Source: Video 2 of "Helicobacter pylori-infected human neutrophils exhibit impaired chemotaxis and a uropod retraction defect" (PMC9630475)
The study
The authors infect neutrophils (PMNs) purified from the blood of healthy human donors with the stomach bacterium Helicobacter pylori and study how the cells migrate in gradients of chemoattractants, and what happens to their shape and internal organisation.

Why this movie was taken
It shows neutrophils infected with live H. pylori (strain NCTC11637 is the wild type used; 5 bacteria per cell) for 4 hours, then placed in an EZ-TAXIScan chamber. Cells were loaded in the top chamber and the attractant fMLF (1 µl of 1 µM) was injected into the bottom chamber, so the gradient rises towards the bottom. Companion movies show uninfected cells and an 8-hour time point. Single panel, transmitted light, no fluorescent marker. The methods give 3 images per channel per minute (one every 20 s) for 60 min, which fits the 181 frames. No clock or scale bar is visible.

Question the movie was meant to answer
How do neutrophils infected for 4 hours move and change shape in an fMLF gradient?

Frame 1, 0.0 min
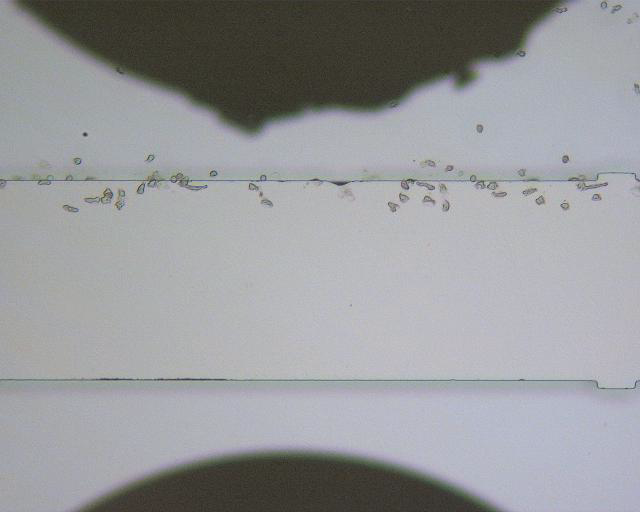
These are human neutrophils, carrying four hours of exposure to live *H. pylori*, lined up to crawl through a shallow gap between two reservoirs toward fMLF, a formyl peptide that mimics bacterial products. In neutrophils generally, fMLF binds the Gi-coupled receptor FPR1. Stronger signalling on the up-gradient side drives PI3K and Rac activity and branched actin growth at a leading edge, while RhoA and myosin II contract the rear. The experiment asks whether infected cells can still read the gradient, hold a single front, crawl and retract their tails.

At this first time point a few dozen cells sit at the loading edge or within about the first sixth of the gap, and the rest of the gap is empty, so little net migration has happened. Many cells in the gap are already irregular or elongated, while several in the loading chamber are rounder. Their cytoskeletons are therefore already active, but several long cells lie along the edge rather than pointing toward the attractant, so shape polarity is not yet aligned with the expected gradient. Infection, confinement, contact with the surface or early fMLF could each have triggered these shapes, and one frame cannot separate them. Individual bacteria are not resolved in transmitted light at this magnification.

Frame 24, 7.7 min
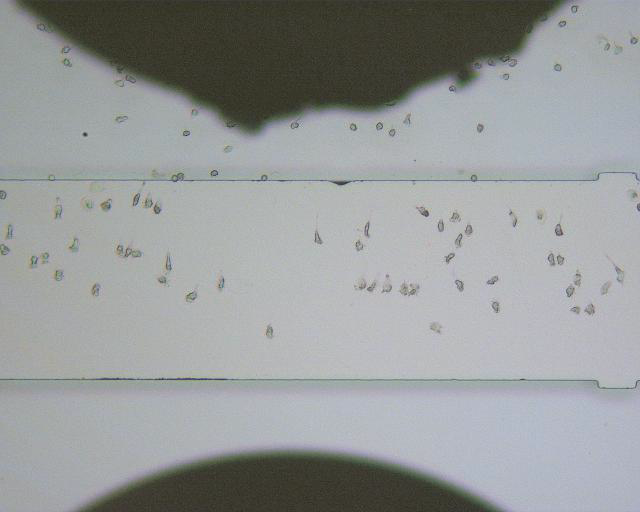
The infected neutrophils read the gradient and crawl steadily up it, so four hours of *H. pylori* has not abolished chemotaxis in these cells. The starting band has moved off the loading edge with mostly forward displacement, and the sideways-lying cells seen at the start have given way to cells mostly pointed toward fMLF. The frontmost cell has gone from about a tenth to three-quarters of the gap at a near-constant pace, roughly 20 µm/min if this is the standard 260 µm channel. Others lag, through slower crawling or later entry.

Several cells now trail thin tails toward the loading side, so actin-driven advance at their fronts is probably outpacing myosin-driven detachment of their rears. Whether infection exaggerates this needs the uninfected companion movie.

Response is uneven: some round cells in the loading chamber and at its edge have not moved, perhaps unpolarised or dying, while other mostly rounded cells keep appearing from the loading well.

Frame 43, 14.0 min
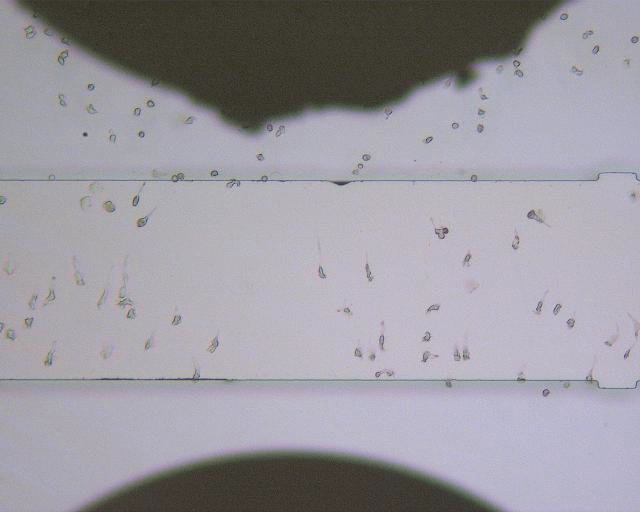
The leading infected neutrophils have now completed the crossing: the frontrunner held its pace, roughly 20–25 µm/min if the gap is 260 µm, and reached the fMLF-side edge by about 10.7 min. Several others are now at that edge and a few lie just past it, so gradient sensing and motility persist across the whole distance.

Retraction looks like the limit for some slower cells. Two long-tailed cells mid-gap advanced only about 7 µm/min while their tails lengthened to some 40 µm, as expected if the front keeps protruding while integrin adhesions at the rear fail to release. Weak myosin contraction or overly strong adhesion could both do this.

Single fronts are also unstable. One mid-gap cell spreads crosswise into two lobes joined by a thin bridge at about 10.3–11.3 min and is one elongated body again by 12.0 min; another bends into an arch just short of the far edge from 13.7 min. Two actin-rich fronts probably compete in each.

Direction fails locally too. One tailed cell turned back toward a pale, stationary neighbour, and nearby cells gathered into a tailed, lobed clump that has barely moved since 10.7 min, probably through mutual adhesion. The round cells along the loading edge remain fixed.

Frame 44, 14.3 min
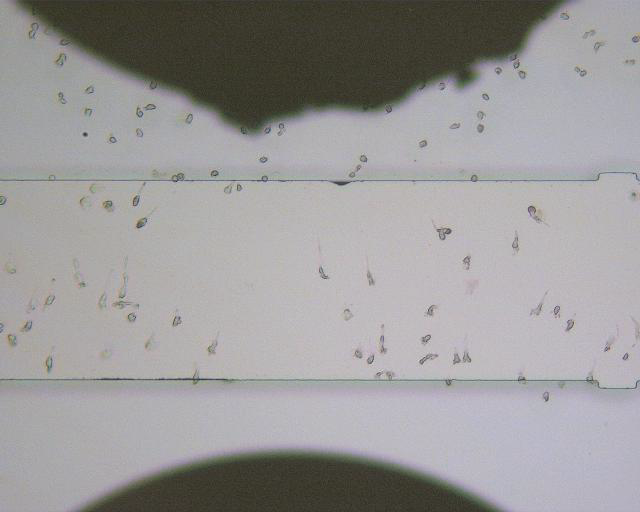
Over these 20 seconds, the infected neutrophils mostly reshape their fronts while creeping on up the gradient. Side-by-side neighbours near the fMLF-side edge change from compact bodies to wedges with broad bases toward fMLF and narrow rears, advancing about 6 µm (near 18 µm/min if the gap is 260 µm). That fits branched actin spreading the front while the rear stays narrow. A tailed cell nearby spreads its front sideways while keeping its long tail, so its front is remodelling faster than its rear lets go.

Steering is also being adjusted. A cell lying crosswise has pulled into a compact, curved shape, whereas the cell below it has stretched obliquely. These are probably short-lived contests between protrusions, common in migrating neutrophils, so they need not be an infection effect.

Two cells at the loading edge have separated and entered the gap, so recruitment continues. The turned-back cell still heads away from fMLF, and the lobed clump remains nearly stationary.

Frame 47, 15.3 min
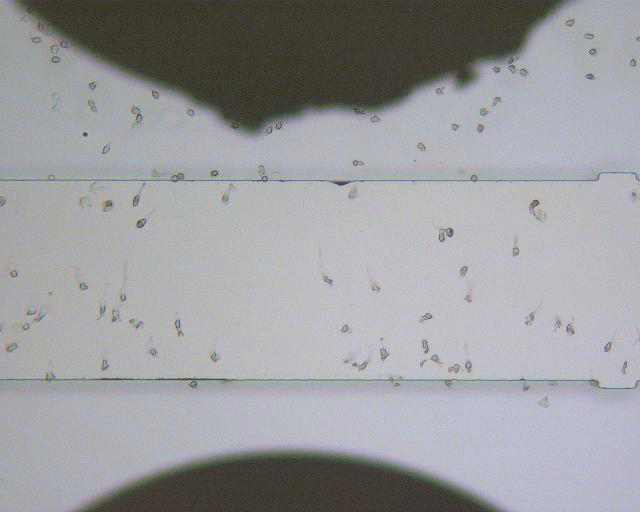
The infected neutrophils are now releasing some of their rears, so retraction is slowed rather than lost. One long-tailed cell near the fMLF-side edge rounds up over the minute, leaving only a small bead where its tail had been. Its rear adhesions probably gave way, by recoil or by shedding a fragment. The two long-tailed mid-gap cells advance roughly 9 and 15 µm, faster than their earlier average, but still with tails. Two tailed cells near the loading side hardly move, so a tail alone does not mean net migration.

The obliquely stretched cell has resolved its contest: the bulk of its body shifts to the opposite end and the former broad end thins into a tail. The arched cell at the far edge likewise gathers toward one of its lobes by 15.0 min. Both support the idea of competing protrusions. The lobed clump now shows two distinct bodies, still touching.

Several cells cross onto the far side, while another enters from the loading chamber, so chemotaxis continues. The turned-back cell stays curled against its pale neighbour.

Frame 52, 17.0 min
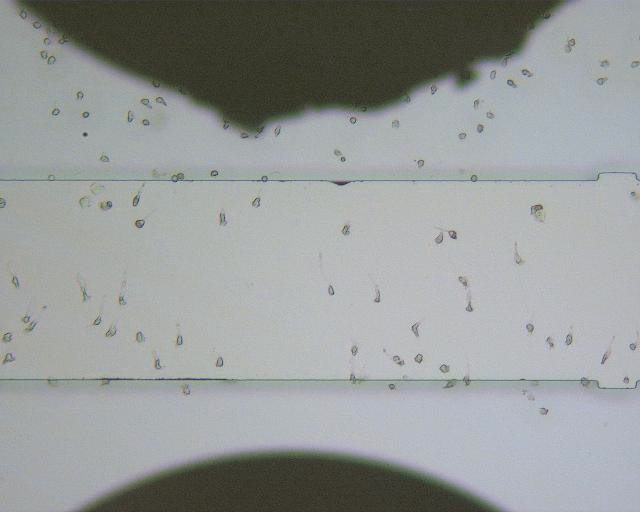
The infected population splits into fast, compact cells and slow, tailed ones. Three recent entrants crawl up the gradient with short bodies and little tail, covering about 28–50 µm, or 17–30 µm/min if the gap is 260 µm. The two long-tailed mid-gap cells fall back to about 7–8 µm/min, so their earlier spurt was brief. All share much the same gradient, which favours rear detachment over lost fMLF sensing as the brake, although weaker protrusion could contribute.

Some rears do let go. A tailed cell in the fMLF-side third shortens its tail quickly and rounds up, as expected if myosin contraction overcomes adhesion. One long-tailed mid-gap cell is now a compact oval, with a faint strand behind it whose connection is no longer resolved. It has probably thinned or snapped.

The two clumped bodies part slightly but make no headway. The turned-back cell draws up against its pale neighbour, through adhesion or perhaps attempted engulfment; contact alone cannot tell.

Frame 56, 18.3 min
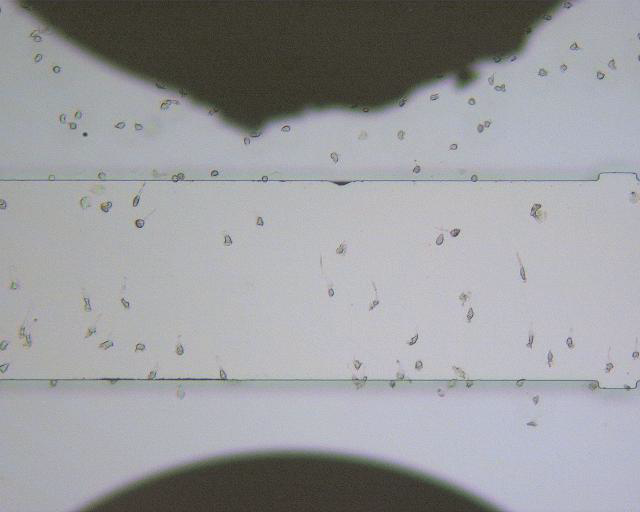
Rear release brings these infected neutrophils some speed, but not the pace of the fastest cells. One long-tailed cell past mid-gap pulls in its tail within about 20–40 seconds, as myosin contraction or a sudden loss of adhesion would do, and goes from about 6 µm/min before to about 10 µm/min if the gap is 260 µm. That fits rear detachment as part of the brake, while the remaining shortfall suggests that weak protrusion probably contributes. The oval cell ahead of the faint strand nearly stalls.

A tailed cell nearer the loading side stretches into a spindle and moves about 15 µm/min, with its tail tip sliding forward as well. Its adhesions are evidently turning over while it stays elongated.

The three compact entrants keep their pace at about 19–22 µm/min. A round cell in the fMLF-side third spreads, then elongates up-gradient, so rounding is reversible there. The two clumped bodies and the turned-back cell remain in place, while more cells reach the far edge.

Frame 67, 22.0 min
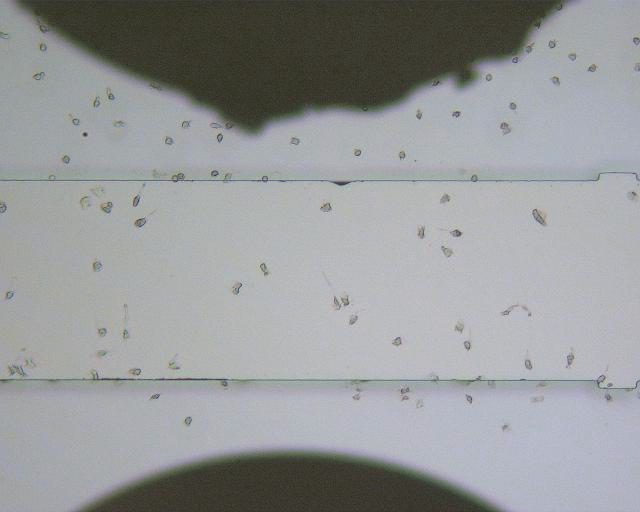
A formerly fast spindle-shaped neutrophil now loses its single front. It travels up the gradient at about 15 µm/min (260 µm gap assumed) until just after 20 min, then bends, and by 22 min it is an arch with two separating lobes joined by a thin bridge. Forward progress slows as the arch widens, as expected if two actin-rich fronts pull against each other without either winning. Weakened front-rear inhibition could cause this, but uninfected neutrophils also split fronts.

The three compact entrants continue at about 17–18 µm/min, and one draws alongside the slow oval cell, which makes only about 4 µm/min. That cell is again visibly joined to its strand, so my earlier suggestion that the strand had snapped was probably wrong, and rear tethering remains a plausible brake.

Contact does not hold every cell: one clumped body spreads and moves away, while its dark partner stays put with a sideways tail. The turned-back cell straightens along its pale neighbour; overlap and engulfment remain indistinguishable.

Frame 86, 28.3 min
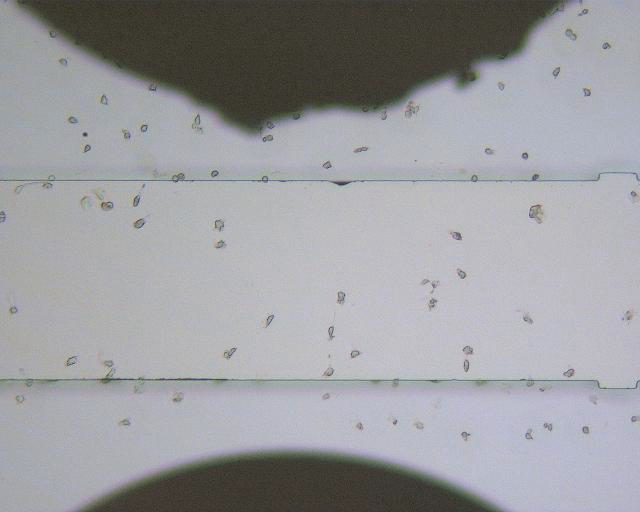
The arched neutrophil restores a single front, so its split was a lasting but reversible loss of polarity. For over five minutes the bulk of the cell shifted between its two lobes, the first lobe dominating before the other gained; by 28.3 min the bridge is gone and one compact body remains. Net advance was only about 12 µm (260 µm gap assumed). Competing Rac-driven fronts, with one finally suppressed, would fit. Another cell became crescent-shaped, then two-lobed, and recovered within about two minutes, while its follower now splits.

The dark, formerly clumped cell loses its sideways tail yet stays put, so for this cell losing the tail does not produce migration. The strand-bearing cell keeps its long tether until about 28 min and makes about 6 µm/min, whereas an untethered cell behind it covers the same gradient at about 19 µm/min and reaches the strand.

Entry and exit continue, with more cells now deep on the fMLF side. A new entrant crosses the loading edge at about 27 min, runs into the turned-back cell at 28.0 min, and by 28.3 min its outline merges with that cell and the pale neighbour.

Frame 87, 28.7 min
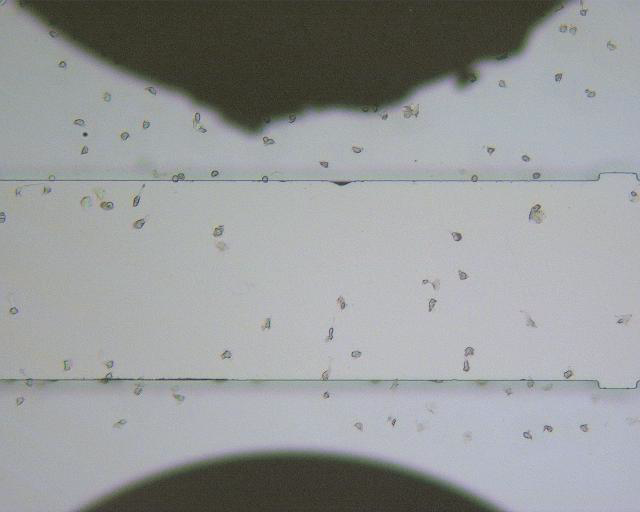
Over these 20 seconds, the infected neutrophils change shape more than they travel. The split follower stays divided: one lobe is now small and compact, the other pale and spread, and a thin bridge joins them, so neither front has been suppressed. The cell just ahead of it turns from a crumpled body into a spindle aligned with the gradient but gains almost no ground, so restored polarity does not bring immediate speed.

Two cells near the fMLF-side third become paler and more drawn out, one with a trailing wisp and one stretched crosswise. They have probably flattened, although a focus change could add to this.

Elsewhere, a compact loading-side cell and the untethered cell behind the strand-bearing one each advance about 7–8 µm, or 22–25 µm/min with a 260 µm gap. The strand-bearing cell manages about 3 µm. At the large pale body, the resident cell is bunched at the loading-facing side while the recent entrant appears to lie along its flank, all still in contact, so adhesion and attempted engulfment both remain possible.

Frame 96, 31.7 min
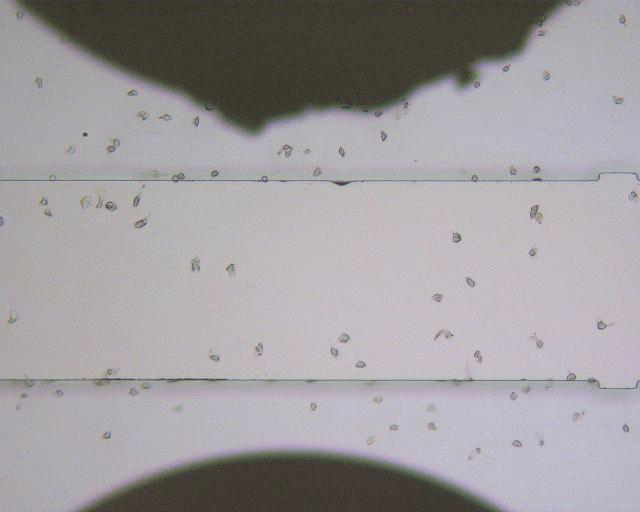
The infected neutrophils keep losing and regaining single fronts. The split follower draws its lobes into one body by about 30 min but gains only about 6 µm/min (260 µm gap assumed). The cell ahead advances at about 13 µm/min, then spreads into a broad two-lobed arch. A crosswise cell instead shifts some 28 µm sideways, trailing a lateral tail: polarised, but poorly aligned with the gradient. These repeats fit competing Rac-driven fronts that usually resolve.

Contact also proves reversible. The entrant that ran into the cluster at the large pale body emerges on its up-gradient side by about 29.7 min, compacts and climbs the gradient at about 14 µm/min. It was held for about two minutes at most and was not engulfed, while the resident cell stays. A touching pair elsewhere separates sideways while both cells advance.

The strand-bearing cell, now trailing only a short wisp, splits briefly at 29.7 min, bends into a crescent at about 31 min and is compact by 31.7 min, yet makes only about 8 µm/min. Its untethered companion spreads crosswise with two lobes at about the same time but still covers some 45 µm at 15 µm/min. Shape changes within minutes in both, so losing a long tail does not by itself make a slow cell fast.

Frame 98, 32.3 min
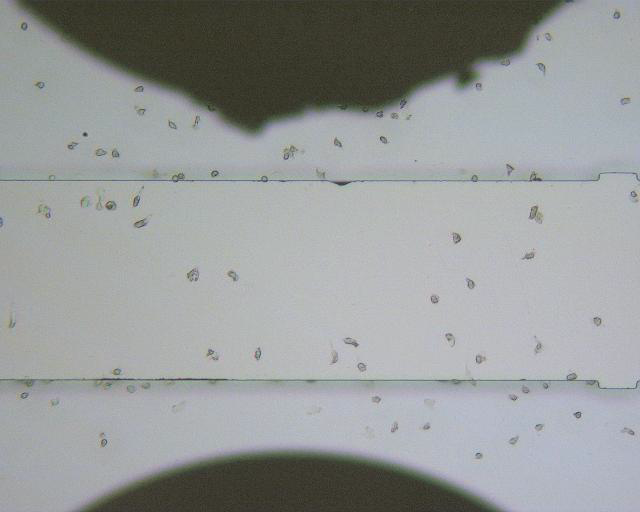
The infected neutrophils mostly rearrange their polarity in these 40 seconds. The broad arched cell gathers into one body within 20 seconds, at the site of one of its lobes, but gains only a few micrometres up the gradient. An earlier arch took over five minutes, so competition between fronts can end gradually or abruptly, probably when one front loses its actin support or adhesion and myosin tension pulls it in.

The crosswise cell withdraws its lateral tail and becomes compact without climbing, so releasing a misdirected rear does not by itself realign it. Conversely, a compact cell in the loading-side half pushes out a side protrusion and turns across the gradient. Near the far edge, one cell stretches sideways while its former neighbour spreads forward and leaves a thin tail.

Locomotion persists: one cell of the pair that had separated sideways gains about 14 µm, or roughly 20 µm/min (260 µm gap assumed), with a forked, lumpy front. The former split follower, now compact and single-bodied, gains only 2–3 µm, and several other compact cells barely move, so compactness does not predict speed.

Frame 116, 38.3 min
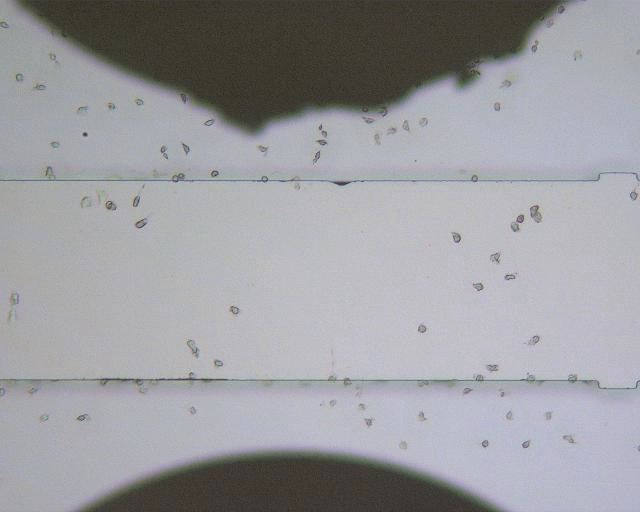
Differences in speed now stand out because infected neutrophils at similar depths in the gap behave very differently. A fresh entrant climbs about 23 µm/min (260 µm gap assumed) past a round cell that has not moved for six minutes. Farther along, a pair starting at the same depth makes about 16 and 8 µm/min. Neighbours should sense nearly the same fMLF, so the brake is probably internal to each cell: weak actin protrusion, strong adhesion or poor contractility.

Motility and steering also separate. One cell travels about 80 µm mostly sideways, gaining only about 25 µm up the gradient, and turns more toward fMLF only in the last minute. It is polarised, but its front is poorly biased by the receptor signal.

Two touching entrants pass the stationary pair near the loading edge without being held, so contact need not arrest cells. A slow cell spreads into pale lobes, then recompacts within a minute.

The long-tailed cells and dark cell beside the pale bodies stay put, suggesting lasting arrest.

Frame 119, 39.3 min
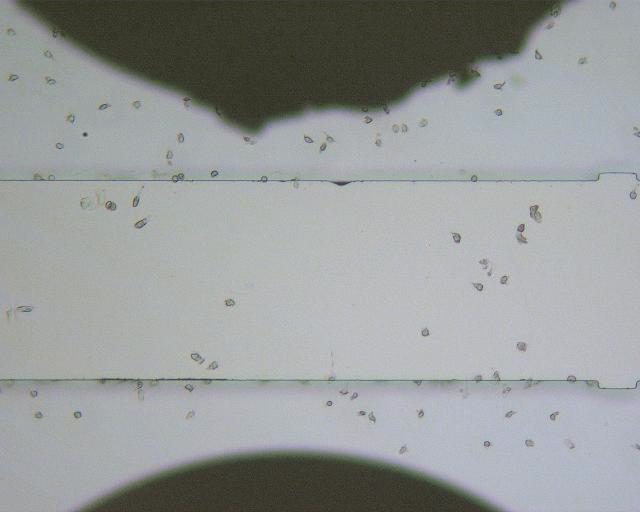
One infected neutrophil loses its single front within seconds, while its neighbours show how unevenly the others hold theirs. This mid-gap cell, compact at 38.7 min, is an arch 20 seconds later and then two lobes joined by a thin bridge, as expected if a second actin-rich front escapes suppression. Its crosswise neighbour pulls in its tail and rounds up, gaining only about 4 µm (260 µm gap assumed).

Steering varies just as much. A cell in the fMLF-side half backs down the gradient by about 9 µm over the minute, while one deeper stretches crosswise, moves about 18 µm sideways and rounds up. Their motors work, but the fMLF bias is weak or overridden. Near the far edge, a broad crosswise cell narrows, turns toward fMLF and reaches the edge, so correction is still possible.

A touching pair advances at about 12–16 µm/min as the paler partner swings ahead, again showing that contact need not arrest migration. The long-tailed cells and those fixed at the loading edge remain in place.

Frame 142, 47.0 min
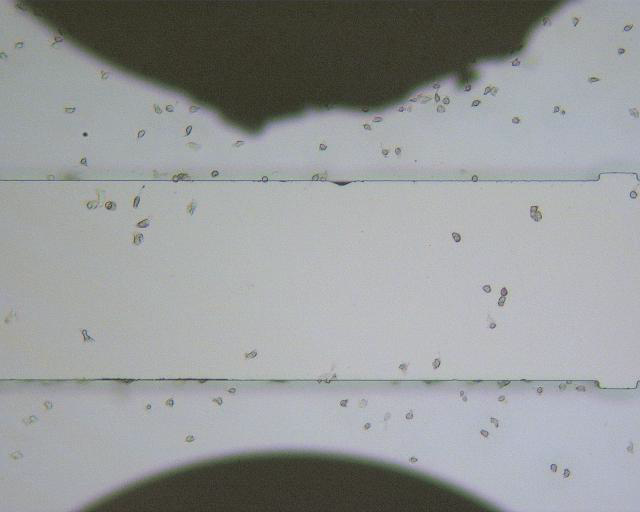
The split neutrophil not only recovers but becomes the fastest of its group. It is still two-lobed at 40.7 min, gathers mostly into one body by 42.0 min, then climbs about 90 µm in five minutes, or 18 µm/min (260 µm gap assumed). One actin-rich front has probably suppressed the other without lasting damage to the motor. Its formerly crosswise neighbour makes about 8 µm/min and draws out a tail. A third cell beside them, compact with only a small point behind it, gains almost nothing, although fMLF should be similar there, supporting a brake within the cell.

The touching pair stays joined for about 85 µm at 11 µm/min, so adhesion between cells can persist during chemotaxis.

Near the loading edge, a new entrant touches and slips past both stalled, elongated cells at about 25 µm/min, so the path there is passable. Elsewhere, a cell leaves the pale body and travels about 80 µm sideways but only 35 µm up-gradient, ending with a forked front: motile, but poorly steered.

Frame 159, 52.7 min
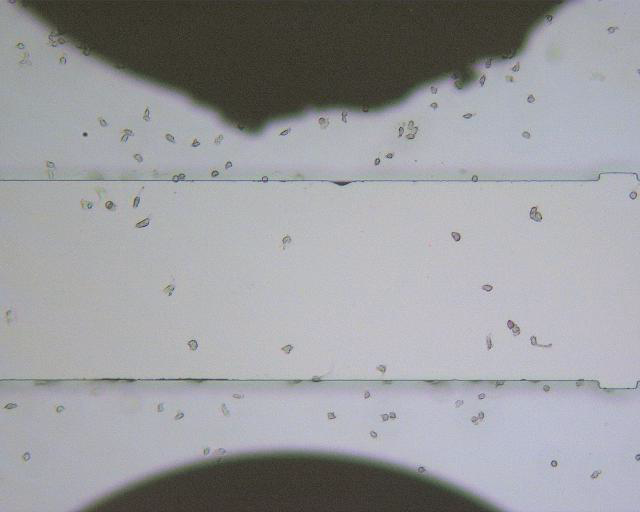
Some infected neutrophils now move against or across the gradient, though others climb as fast as at the start. One cell comes back over the fMLF-side edge from the far side at about 48 min and backs some 50 µm down-gradient by 52.7 min (260 µm gap assumed), ending with a long hooked tail. Another apparently touches that edge, then retreats about 12 µm. A third glides nearly 50 µm sideways with no gain. Their motors work; a shallow or flattening gradient near the reservoir, desensitised FPR1 after high fMLF, or competing signals from cells could weaken the bias, and the movie cannot separate these.

The bias is not lost everywhere: the entrant that passed the stalled cells covers about 140 µm at 24 µm/min, and a new one climbs at about 21 µm/min. A third starts equally fast but nearly stops as it arches, then recovers, consistent with competing fronts costing progress. The forked cell reaches the far edge at 15 µm/min, so its poor steering was temporary.

The joined pair slows to about 7 µm/min, while the long-arrested cells stay put.

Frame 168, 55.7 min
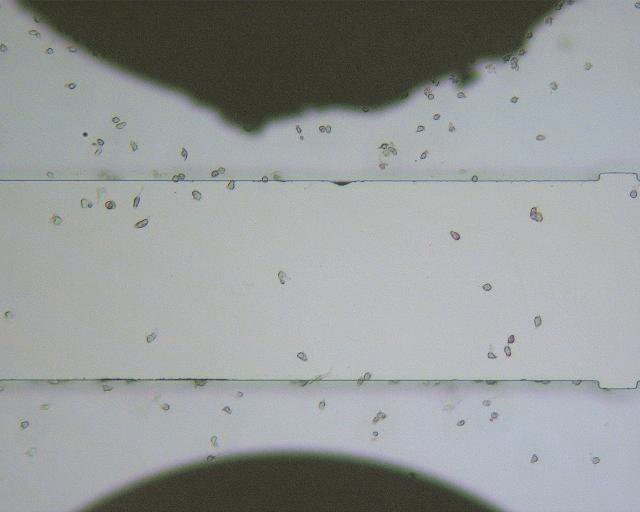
One infected neutrophil keeps moving the wrong way although its neighbours still follow fMLF. The cell with the hooked tail straightens it by 53.3 min, forks briefly at 54.0 min as the tail thins away, then becomes a spindle whose bulk lies toward the loading side. It backs another 24 µm down-gradient (260 µm gap assumed), mostly after the tail is gone. Losing the tail thus probably frees its motor without correcting its steering, and the winning front is the down-gradient one. Three cells at nearly the same depth and within tens of micrometres still advance, at about 6–9 µm/min, which makes a general collapse of the gradient less likely than a cell-specific fault, such as desensitised FPR1 or a competing local signal.

Recruitment also persists: two new entrants climb at 23–27 µm/min, and an older one crosses the far edge at about 20 µm/min. Another spreads, turns crosswise and then hooks, yet averages 15 µm/min, so unstable fronts need not cost much progress. The cell that had retreated from the far edge returns to it, so that reversal was temporary. The joined pair rearranges and is now barely touching, while the long-arrested cells remain fixed.

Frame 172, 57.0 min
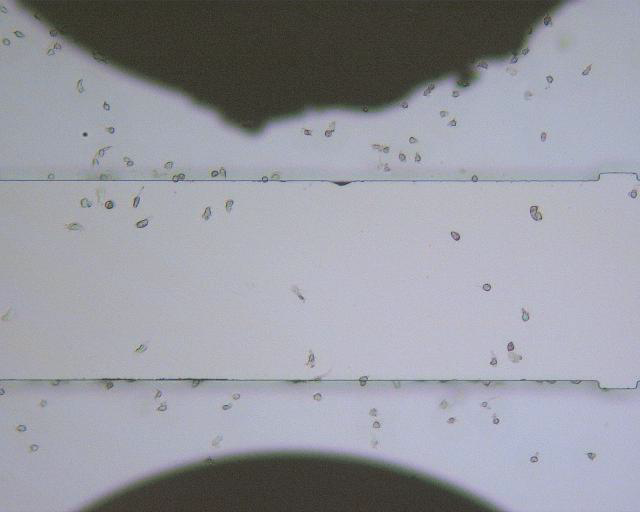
The wrong-way neutrophil stops retreating and may be realigning. It backs about 12 µm down-gradient by 56.3 min (260 µm gap assumed), slides sideways, and by 57.0 min has a narrow end toward the loading side and has regained a few micrometres. That suggests a temporary steering failure, weakening my earlier idea of a cell-specific fault such as lasting FPR1 desensitisation.

The previously hooked mid-gap cell first reshapes crosswise with little progress, then becomes an oblique spindle and gains about 10 µm in the last 20 seconds, as expected once one actin-rich front dominates. By contrast, a cell near the far edge slips sideways, then forks with a tail behind it and barely gains ground.

The two newest entrants keep climbing at 17–19 µm/min, one flattening briefly and recompacting on the way, so the fMLF response persists. In the touching pair, the paler cell spreads broadly ahead of its darker partner, which still makes about 8 µm/min. The long-arrested cells stay put.

